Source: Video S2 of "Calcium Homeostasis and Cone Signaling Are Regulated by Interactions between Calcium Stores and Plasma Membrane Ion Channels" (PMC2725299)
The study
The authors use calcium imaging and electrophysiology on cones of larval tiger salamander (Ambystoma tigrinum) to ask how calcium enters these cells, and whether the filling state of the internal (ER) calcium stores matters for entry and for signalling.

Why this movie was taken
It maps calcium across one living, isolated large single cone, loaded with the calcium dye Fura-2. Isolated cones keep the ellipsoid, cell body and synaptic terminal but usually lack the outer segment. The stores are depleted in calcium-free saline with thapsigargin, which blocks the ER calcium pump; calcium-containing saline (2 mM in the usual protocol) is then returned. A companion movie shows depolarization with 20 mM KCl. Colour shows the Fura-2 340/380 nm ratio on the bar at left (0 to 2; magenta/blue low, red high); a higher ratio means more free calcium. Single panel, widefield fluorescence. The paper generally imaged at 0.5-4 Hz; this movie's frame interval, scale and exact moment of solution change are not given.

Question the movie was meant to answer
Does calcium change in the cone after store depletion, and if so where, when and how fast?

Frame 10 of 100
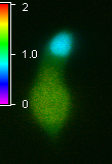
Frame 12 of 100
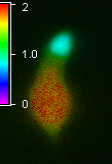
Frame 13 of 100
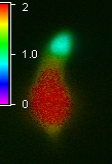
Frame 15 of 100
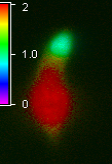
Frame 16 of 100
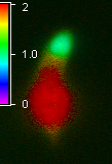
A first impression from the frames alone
The ellipsoid lags on loading, retains calcium on unloading, and traces a loop against the cell body. Frames: at a similar cell-body ratio (about 1.4 at frame 10, about 1.36 at frames 93-99), the ellipsoid reads 0.8-0.9 while loading but about 1.0 while unloading. It is still creeping up to about 1.2 at frames 22-25, after the cell body's clipped zone is widest (frame 17) and while the cell body starts to fall. It then gives back only about a third of its rise. Blurred cell-body light would track the cell body at a fixed fraction and cannot make this loop. Known: cone ellipsoids are packed with mitochondria that can take up calcium. Inference: a slow mitochondrial store charges during entry and then retains or slowly returns calcium, making the inner segment a separate calcium domain. Fura-2 trapped in the matrix, slow exchange through the neck or weak ellipsoid extrusion could give the same loop.

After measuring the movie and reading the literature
Mitochondria-rich cone tip lags behind during calcium re-entry
In one recording of a store-depleted salamander cone given calcium again, the dye signal in the mitochondria-packed end of the cell trails the rest with a lag of roughly 25-40 seconds; an equal delay in both directions explains its slow return without any holding on to calcium, and the slow part was several-fold weaker in the one recording of a depolarized cone.

Limits first: this is one cell and one store-depletion event. No inhibitor, matrix probe or second recording can be opened, so the mechanism is untested.

A salamander cone keeps its mitochondria packed in the ellipsoid, away from nucleus and synapse. When calcium returns after store depletion, does this region copy the cell body? It does not. At equal cell-body ratio (1.4) the ellipsoid reads 0.78 rising and 1.00 falling. The body saturates the colour bar for about ten frames, so I used the neck and terminal. The loop remains (0.78 against 1.02 at neck 1.2), while neck and terminal retrace one another. Background subtraction does not remove it, and blur has no memory. The observation is confirmed in 1 of 1 recording.

The interpretation narrows. A fast part following the neck plus one slow part (8-14 frames, about 25-40 s by the clock on Fig. 4), with equal on and off speeds, predicts that the ellipsoid returns 29% of its rise; it returns 30%. The cell is still on its entry plateau. Retention is therefore neither needed nor excluded.

The KCl movie, also one event, is the available comparison. The slow part is confined to the ellipsoid in both, but at a shared time constant is about four times weaker under KCl (0.11 against 0.48). This survives matched windows, 200 region shifts, an unclipped driver and calcium conversion. Against it, freeing the time constant reduces the contrast to about 2.5-fold in the worst case, because KCl's slow part is poorly determined. The movies also differ in starting calcium, and I cannot prove they show the same cell.

An always-on mitochondrial buffer, or slow passage through the neck, should act in both. I infer, at 0.4, local store-operated entry or slowed clearance with SERCA blocked. Thresholded mitochondrial uptake remains possible. So does dye in the matrix: ellipsoid brightness stays flat while its ratio doubles, unlike the opposed 340 and 380 changes in Fig. 3A.

The paper shows stills of this cell, plots ellipsoid overshoot amplitude and suggests mitochondrial uptake under KCl. Figures 1-4, 6, 7 and S1 contain no trace labelled ellipsoid after depletion. Zebrafish papers already show slow, variable mitochondrial uptake and separate pools. Two likely older papers were not readable.

What is left is a modest kinetic example of a known compartment. Uniporter block, a matrix sensor and KCl pulses in thapsigargin would decide between the explanations.

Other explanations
1. Intrinsic mitochondrial store that charges slowly and retains calcium (first reader), 0.2. For: mitochondria-packed region; slow part confined to it; a weak slow part also exists under KCl. Against: with neck >1.68 for 14 frames under KCl the ellipsoid moves only 0.85 to 0.91; the lag fitted in the main movie over-predicts KCl (1.01 against 0.90; 0.87 against 0.75); KCl washout half-time trails the neck by only 1.0 frame; no asymmetry is required. It survives with a load threshold or dependence on SERCA block. Retention proper is untested.
2. Fura-2 in mitochondria or another compartment, 0.25. For: AM loading; the ellipsoid is about twice as bright as the body; if V is the 340 image, it stays 219-224 while the ratio doubles, whereas the body rises 109 to 188 and Fig. 3A shows 340 and 380 moving in opposite directions in a cone. Against: the manganese/ionomycin result, read by the authors as mostly cytosolic dye, and reversible KCl changes. V may not be the 340 image.
3. Slow exchange through the neck, 0.1. Against: the neck has no lag; the same passage under KCl gives little slow component.
4. Blur, background, bleaching, clipping, focus, 0.05. Blur has no memory; it may supply some of the fast part. A slow falling-limb drift of -0.13 per 100 frames at fixed neck is opposite in sign to the raised values.

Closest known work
Nearest: PMC2725299 (source, opened): same movie; ellipsoid as a separate lower-calcium region, its overshoot amplitude and possible mitochondrial uptake. Left as new: the timing, the loop against neck and body, and the contrast with KCl, in one cell.
PMC7525533 (opened, passages): zebrafish cone mitochondria take up calcium with onset from seconds to many minutes and a suggested load or duration threshold; cytosolic decay 0.024 per s. Same: slow, thresholded uptake is plausible. Differs: matrix probe, sildenafil load, no body-versus-ellipsoid loop in the passages read.
PMC7206026 (opened, passages): 0 to 5 mM calcium return in zebrafish cones; clearance from the cell body 2.3-fold faster with uniporter overexpression; cites mitochondria as a barrier between pools. Differs: no ellipsoid cytosol kinetics in passages read.
PMC2774461 (opened, passages): ER next to mitochondria in the ellipsoid; no matching kinetics.
PMC13197774 (abstract only): mitochondrial uptake and store-operated entry in other cells.
Giarmarco 2017 and Szikra & Krizaj 2007, cited in PMC7206026, were not found and not read; they could hold similar traces.

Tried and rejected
Cell body as reference (clips; replaced by neck and terminal). Separate charge and discharge rates: rms 0.0164 against 0.0205 for one rate (terminal as driver) and 0.0157 for symmetric fast-plus-slow; with one-rate lag alone, asymmetry does improve the fit (fitted off time about 32 frames), so retention is not excluded, only unnecessary. Lag plus linear drift: 0.0201. Six background subtractions: no change. Ratio-to-calcium conversion, Rmax 2.5-10: ellipsoid still returns less (0.32-0.39) than neck (0.58-0.76). Main-movie lag transferred to KCl: failed. A first KCl measurement with unshifted ROIs was discarded because the ellipsoid sits about 8 px higher and 3 px to the right; redone in a check. Results that went against my reading: free time constants weaken the KCl contrast (slow 0.49 versus 0.19 over the full movies, 0.50 versus 0.20 in the rise window) and an offset or drift of long time constant fits KCl as well; under strong calcium conversion the fast coefficients no longer match exactly (0.04 versus 0.08 at Rmax 2.5, tau 14).

